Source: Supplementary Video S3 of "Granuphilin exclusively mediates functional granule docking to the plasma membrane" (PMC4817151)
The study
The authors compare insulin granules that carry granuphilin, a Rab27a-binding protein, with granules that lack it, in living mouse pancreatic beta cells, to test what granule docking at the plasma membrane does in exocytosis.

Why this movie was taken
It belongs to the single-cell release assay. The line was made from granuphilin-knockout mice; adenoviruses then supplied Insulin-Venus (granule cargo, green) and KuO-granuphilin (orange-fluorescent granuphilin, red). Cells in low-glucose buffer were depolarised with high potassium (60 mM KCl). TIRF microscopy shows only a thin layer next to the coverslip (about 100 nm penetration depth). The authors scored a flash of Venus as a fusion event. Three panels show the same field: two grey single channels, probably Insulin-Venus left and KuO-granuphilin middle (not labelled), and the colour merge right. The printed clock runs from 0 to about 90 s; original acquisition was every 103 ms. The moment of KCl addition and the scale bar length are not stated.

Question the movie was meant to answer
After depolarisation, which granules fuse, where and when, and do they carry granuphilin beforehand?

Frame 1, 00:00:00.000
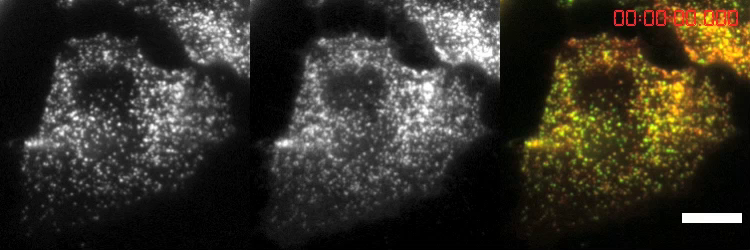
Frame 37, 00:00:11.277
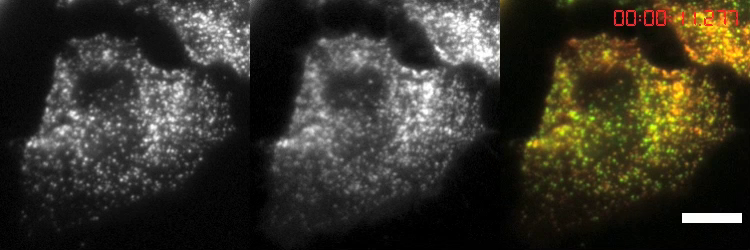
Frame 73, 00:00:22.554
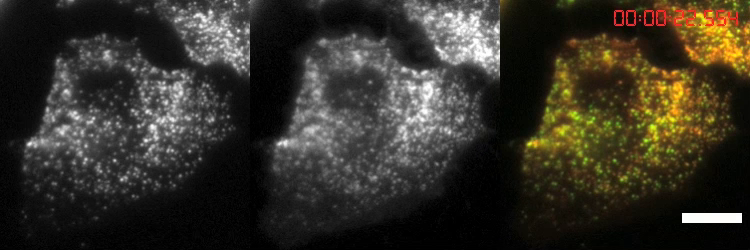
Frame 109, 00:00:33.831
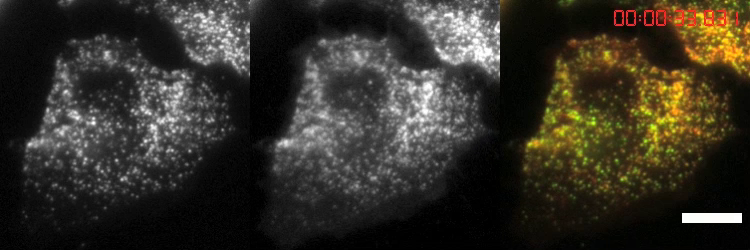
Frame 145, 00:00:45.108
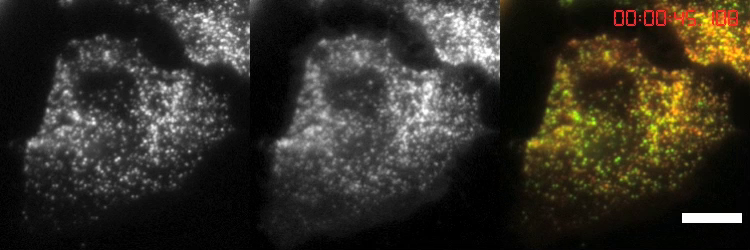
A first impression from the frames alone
Granuphilin-poor, Venus-rich granules cluster over a diffuse Venus haze, while granuphilin-rich ones favour the dense strand. Frames: the merge shows a regional bias already at time zero and still at the end. Below the sparse zone the background itself is relatively Venus-rich and KuO-poor. Inference: the haze could be deeper Venus-filled secretory compartments such as Golgi or ER, and the nearby granules could be young ones that have not yet acquired granuphilin. Alternatively, the local membrane may lack granuphilin's partners. Either would mean that the two classes differ by age or cell region, which would confound comparisons of their fusion probability.

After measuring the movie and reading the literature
Docking protein varies gently across one beta cell
In one cell (1 of 1 scored for this), a steady insulin-rich glow is real, but the insulin granules above it only modestly lack the docking protein granuphilin, as granules elsewhere in the cell also do, and the movie cannot test whether granule age is the cause.

The causes offered, granule age or a membrane lacking partners, could not be tested: there is no pulse label, organelle marker, depth stack or second comparable cell. What can be tested is the pattern, in one cell and three time blocks.

The diffuse insulin-rich patch is real in 3 of 3 blocks. Its background is poorer in KuO-granuphilin relative to Insulin-Venus than the other regions sampled and is steady for 90 s. The dip stays after a smooth tilt is removed, and at most 2% of discs slid across the cell are lower.

The granule claim is weaker. Granules at the patch have less granuphilin per insulin signal than granules on the dense strand in 3 of 3 blocks. The lower cell, with no such patch, is about as poor. About a third of granules are clearly low in either place, against 10-14% on the strand. Per granule, the patch adds nothing significant beyond a gradient. At pixel scale the patch is exceptional in only 1 of 3 blocks by sliding disc, although block regression shows a modest dip. Neighbour similarity is slight and mostly vanishes once both backgrounds are removed. The test would miss a small cluster. I therefore keep a broad, overlapping gradient and drop 'cluster'.

Unequal lighting is a poor sole cause, since granule ratios tilt across the field while background ratios do not. Haze spilling into the measurement, and crowding, remain partial causes.

In Video S1, the only other movie that can test this, granuphilin load is weakly similar among neighbours, and the low granule disc matches the low background disc only in part. Mobility tracking failed its own check.

I also asked whether region could distort the paper's fusion comparison. An automatic count favoured the granuphilin-rich side. Looking at all 19 candidates, only about nine are clear flashes, and they lie on both sides, three of them in or at the edge of the patch. I do not claim an effect.

The paper does not map granule class by region in the text or in Figures 1-5. The nearest work opened shows new and old insulin granules in different places, with new ones rare in TIRF, which argues mildly against a young pool here. What is left is modest within-cell variation, measured in one cell, with its cause unknown.

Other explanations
1. Unequal illumination. Granule ratio tilts across the field (x +0.18 to +0.27, y -0.19 to -0.31 per 100 px); background does not (within 0.1). Unlikely as the sole cause (10%); deconvolution or display scaling cannot be excluded.
2. Spill of unresolved Venus haze into granule measurement. The dip is clearer at pixel scale than per spot; 30% for the local dip.
3. Crowding/background. Clustering largely disappears in 2 of 3 blocks after removing both backgrounds, though the x-y tilt survives amplitude and Venus background. Contributes, 30%.
4. Young granules not yet carrying granuphilin. Untested; in MIN6 new insulin was sparse in TIRF, against it; 10-15%.
5. Membrane lacking syntaxin/Munc18. Untested; 15-20%.
6. Autofluorescence or cell-height variation as the haze. Untested; 15-20%.

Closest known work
Nearest opened: PMC3485036 (by passages): new and old insulin granules are separate populations, new ones lie inside and are sparse in TIRF; no granuphilin. PMC4817151 (source, opened): same two classes, no spatial map. PMC9478610 (ageing section opened): age, mobility, fusion and debated localised release; no granuphilin map in what I read. PMC9988257 and PMC10511056 (opened by passages): same group, KuO-granuphilin classes counted, no regional map in passages read. PMC12393827: abstract only, fusion localised at the ECM side. Left as new: only a within-cell granuphilin/insulin gradient measured in 1 cell, not its cause.

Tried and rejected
Tracking: rho=0.02, p=0.71 between displacement and K/V; it failed to recover the paper's known mobility difference, so it says nothing either way. Proxy for the paper's 2x cut called 85-94% of spots negative, unusable on display-scaled video. Fusion-by-region result downgraded after viewing the events: many candidates are shape changes or movement. Supplement name guessed and refused.

